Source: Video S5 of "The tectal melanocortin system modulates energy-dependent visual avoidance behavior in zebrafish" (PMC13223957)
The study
The authors ask whether hypothalamic melanocortin signalling, known for its role in energy balance, acts on the optic tectum, a visual centre, and on how larvae respond to small and large objects. They compare starved and fed larvae and disturb the receptor Mc4r with drugs or a dominant-negative transgene.

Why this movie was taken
It is an example recording from the live-prey assay. A single freely moving larva, 7 days post-fertilization (standard length 3.5-4.0 mm), is in a small round chamber (20 mm wide, 2.5 mm deep) with live paramecia, lit from below by a ring LED, so animals look bright on a dark background. No fluorescent marker is shown. Single panel, recorded at 35 frames per second and shown in real time; no clock or scale bar is printed. The feeding state and genotype of this larva are not stated. File order points to the paramecia movie; a companion movie uses rotifers, so the prey type is not completely certain.

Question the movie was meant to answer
How does the larva behave towards the small live organisms around it, and what becomes of those it comes near?

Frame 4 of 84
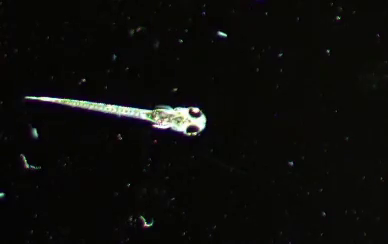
The larva is at rest with its body straight and both pectoral fins held along its flanks. It has not moved for the first 85 ms or so of the recording, so it is between swim bouts. At 7 days its yolk is largely used up, and it must catch food by sight. From other work, the retina sends small moving spots to the optic tectum, which maps where they are and drives hindbrain circuits that turn the eyes inward, orient the body with small tail bends, and end in a strike or suction capture. Large or looming objects instead tend to evoke avoidance. Hunger shifts that balance toward approach, and the study asks whether melanocortin signalling through Mc4r in the tectum contributes. This larva's feeding state and genotype are unknown, so the movie can only illustrate the behaviour.

The rod-shaped bodies, one almost abeam on the larva's left and nearly 2 mm away, another beside its tail, are slender and roughly 0.2 mm long judged against the larva, which fits paramecia. The one on the left already drifts forward, so it is alive; many smaller specks stay put and may be debris. The eyes' long axes are turned nose-inward by only about 25° in total. In other work a hunting episode is scored from about 45° (PMC7561354), so this larva is not yet hunting.

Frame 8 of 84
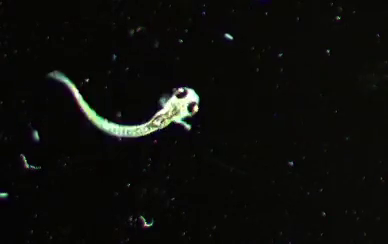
The larva breaks its rest with a fast left turn and starts to turn its eyes inward. It stays straight and still for about 85 ms, then within one frame interval (about 29 ms) its trunk and tail bend strongly to the left, its head swings by roughly 45°, and both pectoral fins leave the flanks. Left axial muscle probably contracts on command from hindbrain neurons driving the spinal cord. In the same interval the right eye, the one opposite the prey, swings about 15° toward the nose while the left eye hardly changes in the head.

The turn swings the snout toward the rod on its left, which was almost abeam and now lies about 20° off the head axis, some 1.4 mm away. In other work the first prey-directed swim comes with near-maximal convergence of the eye opposite the prey (PMC3650304), so this is probably a tectally guided hunting turn. The spread fins also argue against a short-latency startle, which leaves them idle (PMC3281131). The bend's time course is unresolved at this frame rate.

That rod glides forward at about 1.2 mm/s, and the other two also shift, supporting swimming paramecia. Most small specks and the curved fragments stay put, so they are probably debris. No prey has been contacted.

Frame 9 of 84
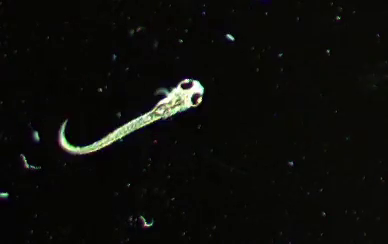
The larva is turning its left bend into propulsion. In one frame interval (about 29 ms) its front trunk straightens while the strong leftward curvature now lies in the tail, as expected if contraction passes tailward along the left myotomes. Spinal circuits produce such waves by activating successive segments with a delay. The frame rate could hide an extra half-beat, so this tail curl may belong to the next beat. It should not be read as a hunting J-turn, in which the tail tip bends while the body stays nearly still.

The head advances only about 0.2 mm and swings back right by a few degrees, so the turn itself was already done. The right pectoral fin folds back while the left stays out, perhaps helping steer or balance. The paramecium glides on, about 1.2 mm away and still 20-25° left of the head axis, so the turn has not centred it. The right eye is now about 35° nose-inward and the left about 14°, close to 50° together. That is well above the resting 25° and in the range of hunting, with the eye on the prey's side lagging, so a spontaneous turn becomes unlikely.

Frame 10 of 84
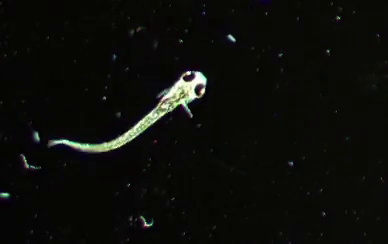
The larva carries its left turn forward as a swim, which brings it nearer the paramecium. The tight curl at the end of the tail has opened into a shallow left bend and the tip now flicks slightly to the right, so the left muscle is probably relaxing as right myotomes take over. Spinal commissural inhibition normally enforces such alternation, but at about 29 ms per frame a half-beat could be missed.

The pectoral fins have exchanged roles: the left folds in while the right swings out. In other work on larvae, alternating fin strokes accompany slow swimming, including the forward swims of prey tracking, whereas fast escape swims lack them (PMC3281131). That makes an escape unlikely.

The head advances about 0.2 mm and turns roughly 6° further left, leaving the paramecium about 1 mm away and about 13° off the head axis. This shift, mostly the larva's own movement, fits approach. The eyes hold their combined angle near 48°, about twice the resting value and still mostly through the right eye, so convergence lasts beyond the turn. Nothing has been contacted.

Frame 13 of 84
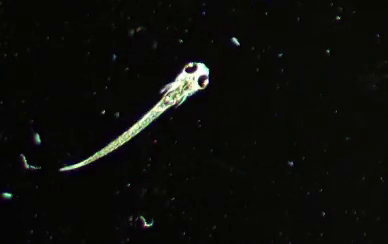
The larva is ending this swim bout with the paramecium almost straight ahead. Its tail swings once to the right, then back to a smaller leftward bend that is fading, so the spinal rhythm still alternates sides while the drive from hindbrain probably falls. The head's advance drops from about 0.13 mm in the first frame interval to about 0.03 mm in the last, as water drag quickly stops so small a body. The left pectoral fin sweeps out once more, then both fold back.

The head gains another 5° or so of left rotation while the paramecium swims across its path, leaving the prey about 0.8 mm away and within roughly 5° of the head axis. The eyes converge no further: together they stay near 48-50°, the right about 30° nose-inward and the left less than 20°. In other work this partial, lopsided convergence is typical of the first swim of a hunt (PMC3650304). Convergence places frontal prey in both eyes' view, and slowing probably lets the tectum update its position. No strike or contact has occurred.

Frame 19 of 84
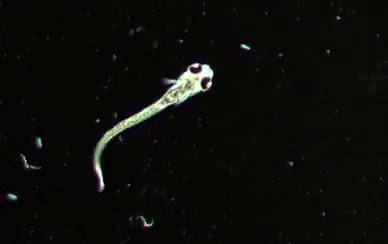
The larva pauses, then starts a second, rightward steering movement that follows the paramecium, and its left eye now joins the convergence. Its residual left bend relaxes, leaving it nearly motionless with both pectoral fins folded for about 115 ms. Meanwhile the paramecium swims to the larva's right at roughly 1.4 mm/s, drifting to about 10° off the head axis and 0.9 mm away.

Within the next frame interval, the rear half of the tail bends sharply right and the left pectoral fin swings out. The head turns about 6° right and shifts about 0.1 mm, mostly sideways with little advance, bringing the prey back near the midline at roughly 0.8 mm. A bend concentrated in the tail with almost no approach resembles the J-turns known from larval hunting, but one frame cannot separate it from an ordinary turn beat.

As the tail bends, the left eye swings roughly 12° toward the nose, taking the combined angle from about 44° to nearly 60°. In other work the second swim of a hunt brings both eyes to maximal convergence (PMC3650304), and this larva follows that two-step pattern. Together with turns first left, then right, it makes visual pursuit very likely. Tectal circuits probably updated the target during the pause. No contact has occurred.

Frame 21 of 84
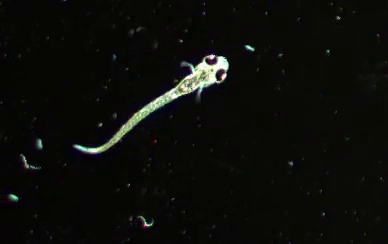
The larva turns its rightward correction into a slow forward swim that closes on the paramecium. The right bend first moves tailward, with the blurred tip already whipping left; one frame interval (about 29 ms) later the bend has opened out and the end of the tail curves left. Right myotomes probably relax in a head-to-tail sequence as left ones take over. This reversal makes the earlier J-turn less likely, since J-turns bend repeatedly to one side.

The left pectoral fin reaches full extension, then folds back as the right one opens, the alternating stroke expected of a slow swim rather than an escape. Both eyes are now turned strongly inward, the left by about 30° and the right by about 35°, so the convergence begun one eye at a time is complete at near 65°.

The head advances about 0.18 mm per interval, near 6 mm/s, with only a few degrees of further rotation. The paramecium glides on at about 1.6 mm/s without visibly fleeing, so the gap shrinks from about 0.8 to 0.55 mm and it stays within roughly 5° of the head axis. The tectum probably now supports approach more than reorientation. No strike or contact yet.

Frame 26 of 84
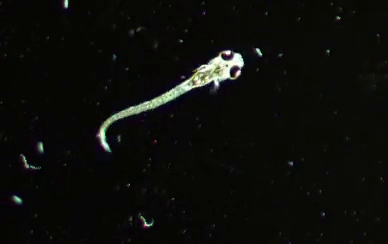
The larva ends its second bout, pauses briefly, then begins a third that brings the paramecium back in front. The tail tip first flicks right as both pectoral fins fold, and forward travel falls from about 0.13 mm to 0.03 mm per frame interval. The body is then straight and almost still for about 30-60 ms, so the spinal rhythm has probably stopped, giving the tectum a steadier image for updating the target. The eyes stay converged at a little over 60° throughout, so the hunt continues across the pause.

Both fins then spread together while the head barely moves. One interval later the rear tail hooks strongly right, the left fin folds, and the head advances about 0.1 mm. Right caudal myotomes probably drive this bend. It again resembles a J-turn, in which the fins also tend to move in unison (PMC3281131), but could be a swim's first half-beat.

During the pause the paramecium drifts right at about 1.4 mm/s and slips to nearly 10° off the head axis. The head's turn of about 6° then returns it to within a degree or two of the midline, at nearly 0.4 mm. These repeated small corrections strengthen the case for visual pursuit. No contact or strike has occurred.

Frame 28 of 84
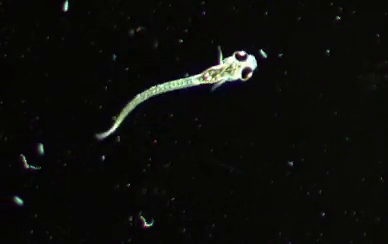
The larva turns the rightward hook into another slow forward swim that almost closes on the paramecium but overshoots its bearing. The hook opens into a broad right bend farther forward along the body while the tail tip flicks left, so left caudal myotomes have probably taken over. This reversal favours a swim's first half-beat over a J-turn. The right curvature does not simply move tailward, so about 29 ms per frame may hide a half-beat.

The pectoral fins alternate, the left swinging out as the right folds, then the right starts to reopen. The head advances about 0.14 mm per interval, near 5 mm/s, and rotates roughly 7° right.

The paramecium glides on at nearly 2 mm/s without clearly fleeing. It is now only about 0.2 mm from the snout, but has slipped to roughly 13° left of the head axis. Visual feedback probably lags the prey's movement, so another correction may be needed; depth is unseen, and no strike or contact is visible.

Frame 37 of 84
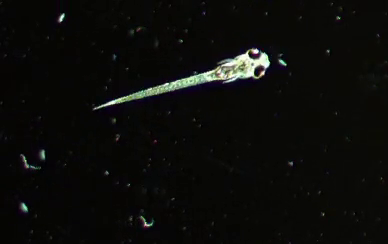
The larva ends its third bout and holds still at close range without striking. The tail tip swings left, then settles through a faint right bend, while the right pectoral fin takes a last outward stroke and both fins fold. The head gains about 0.2 mm over the first three frame intervals (about 85 ms), then only coasts slightly. The spinal rhythm has probably stopped as hindbrain drive fell.

The body then stays straight for about 170 ms, longer than the two earlier pauses of roughly 115 and 30-60 ms. Meanwhile the paramecium, still swimming at roughly 1.6 mm/s, crosses the head axis to almost 15° on the right. The gap narrows to about 0.1 mm, then reopens to 0.2-0.3 mm by the prey's own motion, so no corrective turn was needed to recentre it at first.

The eyes stay converged at about 65° without drifting, so the hunt is suspended, not abandoned. In other work, larvae strike from about 0.5 mm once the prey is centred (PMC12237402). Here the prey may have been too close, off axis or at an unsuitable, unseen depth, and the tectum may be updating its position.

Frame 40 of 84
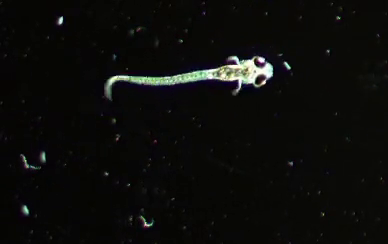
The larva breaks its long pause with a fourth, rightward bout that continues the pursuit, and its eyes converge further. It stays still for one more frame interval, then within the next (about 29 ms) its front trunk bends right, its tail end curves left, and its head turns roughly 11° right without advancing. One interval later the trunk bends slightly left and the tail tip hooks right. This fits right-sided contraction passing tailward as left myotomes take over, so it is a propulsive wave, not a pure J-turn.

Both pectoral fins spread together and remain out, unlike the alternating strokes of earlier swims. In other work, fins move in unison mostly during orienting J-turns and when braking after a strike (PMC3281131), so here they probably accompany the reorientation. With the turn, the eyes close in from about 63° to about 75°, mostly by the left eye, which keeps near prey in both eyes' view.

The turn carries the head axis past the paramecium, from about 17° on its right to 5-10° on its left. The head then advances about 0.1 mm, but the prey swims on at about 1.4 mm/s, still 0.25-0.3 mm ahead. The larva may be preparing a strike; no lunge or contact is visible yet.

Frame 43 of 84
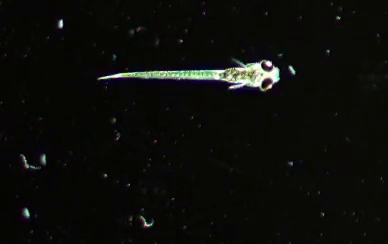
The larva lets its fourth bout die out without striking, and the paramecium stays free just ahead of its snout. The hook at the tail opens step by step until the body is almost straight, and no clear leftward beat follows. Spinal motor drive has probably ceased, leaving the trunk's elasticity and water drag to straighten the tail. The head advances about 0.1 mm in the first frame interval (about 29 ms), then coasts almost to rest.

The pectoral fins fall out of step: the left swings fully outward as the right folds back, then the left begins folding too. The brief paired spread was therefore more likely steering or braking than the start of a strike.

The head turns only a few degrees right. The paramecium slips to about 15° left of the head axis, then its own swimming at about 1.7 mm/s brings it back to roughly 10°, still about 0.25 mm away. The eyes hold the tighter convergence of about 75°, so the larva is still locked on and is probably entering another visual update pause.

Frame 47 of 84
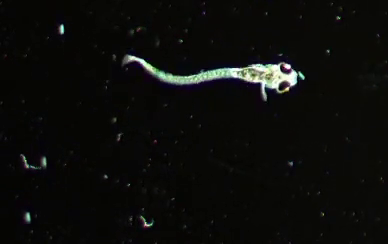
The larva starts a fifth bout after less than about 60 ms of stillness and brings its snout almost to the paramecium, so the longer pause I expected did not happen. Both pectoral fins spread before the head moves, as at the start of the last two bouts. This probably steadies the head as hindbrain drive resumes, and does not mark a strike.

In the next frame interval the rear tail bends right while its tip whips left. A broad left bend then grows in the mid-tail and the tip flicks right, so left and right myotomes are probably alternating in a propulsive swim. The left fin folds as the right opens, again the slow-swim pattern.

The head turns roughly 6° right, following the prey's drift, and its advance grows from about 0.09 to 0.16 mm per interval. The paramecium swims on at about 2 mm/s, now just left of the snout tip and within 0.1 mm in projection. A capture attempt may be starting, but no mouth opening is resolved and unseen depth leaves contact uncertain.

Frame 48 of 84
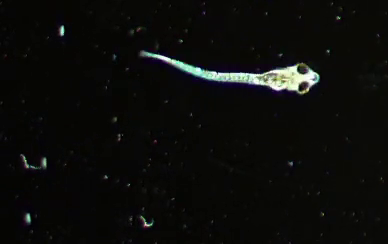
The larva probably strikes, and its snout sweeps through the place where the paramecium was. In one frame interval (about 29 ms) the head surges forward about 0.4 mm, near 13 mm/s and more than twice any recent interval, and turns about 9° left, toward the prey. The strong S-shaped tail wave has opened into a shallow left bend, so a vigorous left-right stroke of the myotomes probably drove the surge. Both pectoral fins are now tucked, unlike the alternating strokes of the approach swims, as expected for a faster capture swim.

The snout now projects as a narrow tip with a bright rim around a small dark gap, which is probably the open, protruding mouth. In other work, most larval strikes combine such a lunge with suction (PMC3281131). The eyes reach their strongest inward angle of the approach, near 80°, although a tilt of the head may exaggerate it. The paramecium is no longer visible as a separate rod. It may be in the mouth, at the lips or hidden beneath the head, so capture is likely but not yet proven.

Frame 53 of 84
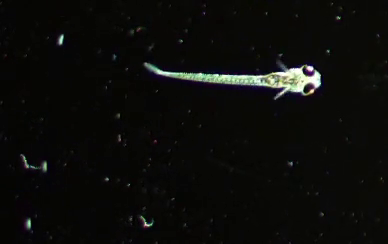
The larva brakes after its surge, nearly lets the paramecium slip at the lips, and then very probably takes it in. Its head gains about 0.1 mm in the first frame interval, backs off by about 0.06 mm in the next, then jogs forward and back by 0.03-0.05 mm. A bright body about 0.1 mm long, roughly half a paramecium, protrudes at the lips. It keeps its place in the water while the head recoils, so for one frame a thin dark gap separates it from the snout. It touches the snout again a frame later and is gone by about 115 ms after the strike frame, leaving the snout short and blunt.

A second intake would explain this, because the head was then moving slightly backward. In other larval fish, weak suction can let prey slip out as the mouth closes (PMC7240303). A protruded jaw, or prey slipping beneath the head, is less likely but not excluded.

The tail end curls sharply left, then opens with no clear right beat, so left caudal myotomes probably contract as rhythmic drive stops. Both pectoral fins spread, fold and spread again together, as in other work after fast strikes (PMC3281131); their strokes probably brake the larva and cause the jogging. The eyes stay converged at about 75°, so the hunting posture is not yet released.

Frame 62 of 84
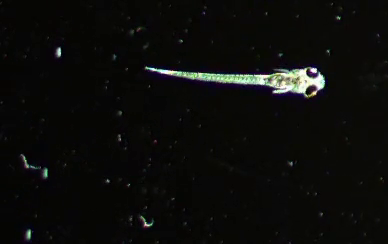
The larva settles into rest after its probable meal, and nothing more comes out of its mouth. About 400 ms after the strike, no rod has reappeared near the snout, which stays short and blunt. This strengthens the case for swallowing, although prey hidden beneath the head cannot be excluded.

Both pectoral fins make one last paired sweep forward and back, and the head jogs with it. The left fin is then folded within about 60 ms, while the right closes gradually over about 200 ms. The leftward tail curl opens slowly without a counter-beat, so left caudal myotomes are probably relaxing and elastic tissue is restoring the straight posture. The head creeps forward by less than 0.1 mm and turns about 5° right. Inertia would fade much faster in so small a body, so body straightening and the fin's closing stroke more likely account for it.

The eyes ease from about 75° to 65°, nearly all through the left eye, which partly offsets the head's right turn. They remain strongly converged, so the larva has not left its hunting posture, perhaps because it is still handling food. The other paramecia, all well behind the head, move at roughly 0.5-1.1 mm/s without drawing a turn.

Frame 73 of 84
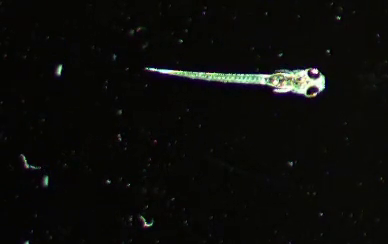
The larva keeps its body at rest for another 310 ms or so, and at the end its eyes swing apart, closing the hunt. Its head moves by no more than a few hundredths of a millimetre and turns a few degrees right, no tail beat appears, and the slight leftward tail curve relaxes a little further. The spinal swim rhythm is probably silent. Both pectoral fins lie close to the body.

The eyes first drift only slightly, still about 60° inward in total. Then, within one frame interval (about 29 ms), the right eye swings outward by almost 20° and the total falls to about 40°. In other work a divergent saccade ends the high-vergence hunting gaze, usually with the capture or abort swim itself (PMC7618497). Here it comes about 700 ms after the strike and without a swim, perhaps because the larva was still dealing with its prey. No rod has reappeared around the mouth, which further favours swallowing.

The three remaining paramecia keep swimming at about 0.5-1.2 mm/s, and one is leaving the field. The other two are 5-6 mm behind the larva's head, where each would span only about 2° and may lie in or near the eyes' rear blind zone. The lack of pursuit therefore says little about satiety.

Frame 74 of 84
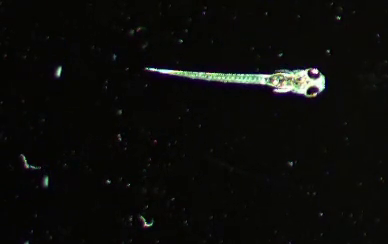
The larva stays at rest for one more frame interval (about 29 ms), with its eyes now released from the hunt. Its head, tail and folded pectoral fins hold their positions, so its swim circuits probably remain silent, although so short a step adds little. The right eye opens another 2-3°, leaving the two eyes a little under 40° inward in total, below the range used to score hunting in other work (PMC7561354). The swing apart was therefore not a flicker. Nothing emerges at the mouth, which remains consistent with swallowing.

The paramecia supply the other movement. The one behind the tail glides along its own long axis, toward the larva's right, at roughly 1.2 mm/s, as expected when beating cilia drive a cell forward. The other, farther to the larva's right, moves too little to measure over this interval, and the third is now out of view at the field edge. Neither visible cell approaches the space in front of the eyes, so the larva's stillness still cannot distinguish satiety from the lack of a suitable target.

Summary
A larval zebrafish catches moving prey by sight. In other work, the retina and tectum locate a small target, and hindbrain and spinal circuits turn that position into inward eye movements and brief swim bouts. Here the larva rests with its eyes about 25° inward in total, then at about 0.2 s turns roughly 45° left toward a paramecium about 1.4 mm away as its right eye swings nose-inward. The left eye joins with the second bout, bringing the total to about 65°. Over about 1.1 s it makes five bouts, with alternating left-right tail bends, and turns first left, then mostly right as the prey drifts. The pauses probably let it update target position. It closes to 0.1-0.25 mm by 1.0 s, waits about 170 ms without striking, then follows twice more with its eyes near 75°. At about 1.35 s it surges about 0.4 mm in one frame interval, probably with its mouth open. Part of the prey shows at the lips for about 85 ms, once apparently separated from the snout, before it vanishes. Paired fin strokes probably brake the larva. It then stays nearly still, eyes converged, until they swing apart at about 2.05 s; it makes no further bout before the movie ends at about 2.4 s.

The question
The larva orients to one nearby paramecium, pursues it in short corrected bouts and very probably eats it. The movie answers this clearly for pursuit and partly for the prey's fate. Frames 8-47 show the approach, with turns that follow the prey and eye convergence in two steps (frames 8 and 19-20), the pattern known from hunting larvae (PMC3650304). Frame 48 shows the surge. Frames 49-51 show what is probably the prey's end at the lips, and from frame 52 it is gone and does not return. Swallowing itself is not resolved, and prey hidden beneath the head cannot be excluded. The eyes diverge at frame 73, ending the hunt. The other paramecia stay far away and are not pursued. A single larva of unknown feeding state and genotype, with no large object present, cannot show any effect of hunger or Mc4r.

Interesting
The capture looks nearly lost. After the surge the head recoils about 0.06 mm while the bright body at the lips keeps its place, then disappears while the head is again moving slightly back (frames 49-52). A second suction is my guess; in other larval fish, prey can slip out as the mouth closes (PMC7240303). High-speed side views of the jaw would test it.

The eyes stay converged for about 700 ms after the strike, then diverge without a swim (frames 48-73). In other work divergence often comes with the capture swim (PMC7618497). I am sure of the delay and unsure of its cause; comparing divergence times after clean captures, slips and misses could show whether prey handling prolongs the hunting state.

The larva withholds its strike during the long pause (frames 30-38), although the gap is about 0.1-0.3 mm and its eyes stay converged. Prey depth, bearing or drift may have been unsuitable. The pause is clear, its cause a guess; synchronized side and top views, or virtual prey with independently varied depth and speed, could separate these.

The paramecium swims at about 1.4-2 mm/s, rising to roughly 2.5 mm/s only in the last interval before the strike, without clearly fleeing (frames 19-47). Slow swimming may keep flow at the prey below its escape threshold. I am moderately sure of the behaviour and unsure of the cause; particle velocimetry and controlled flow pulses could test it.

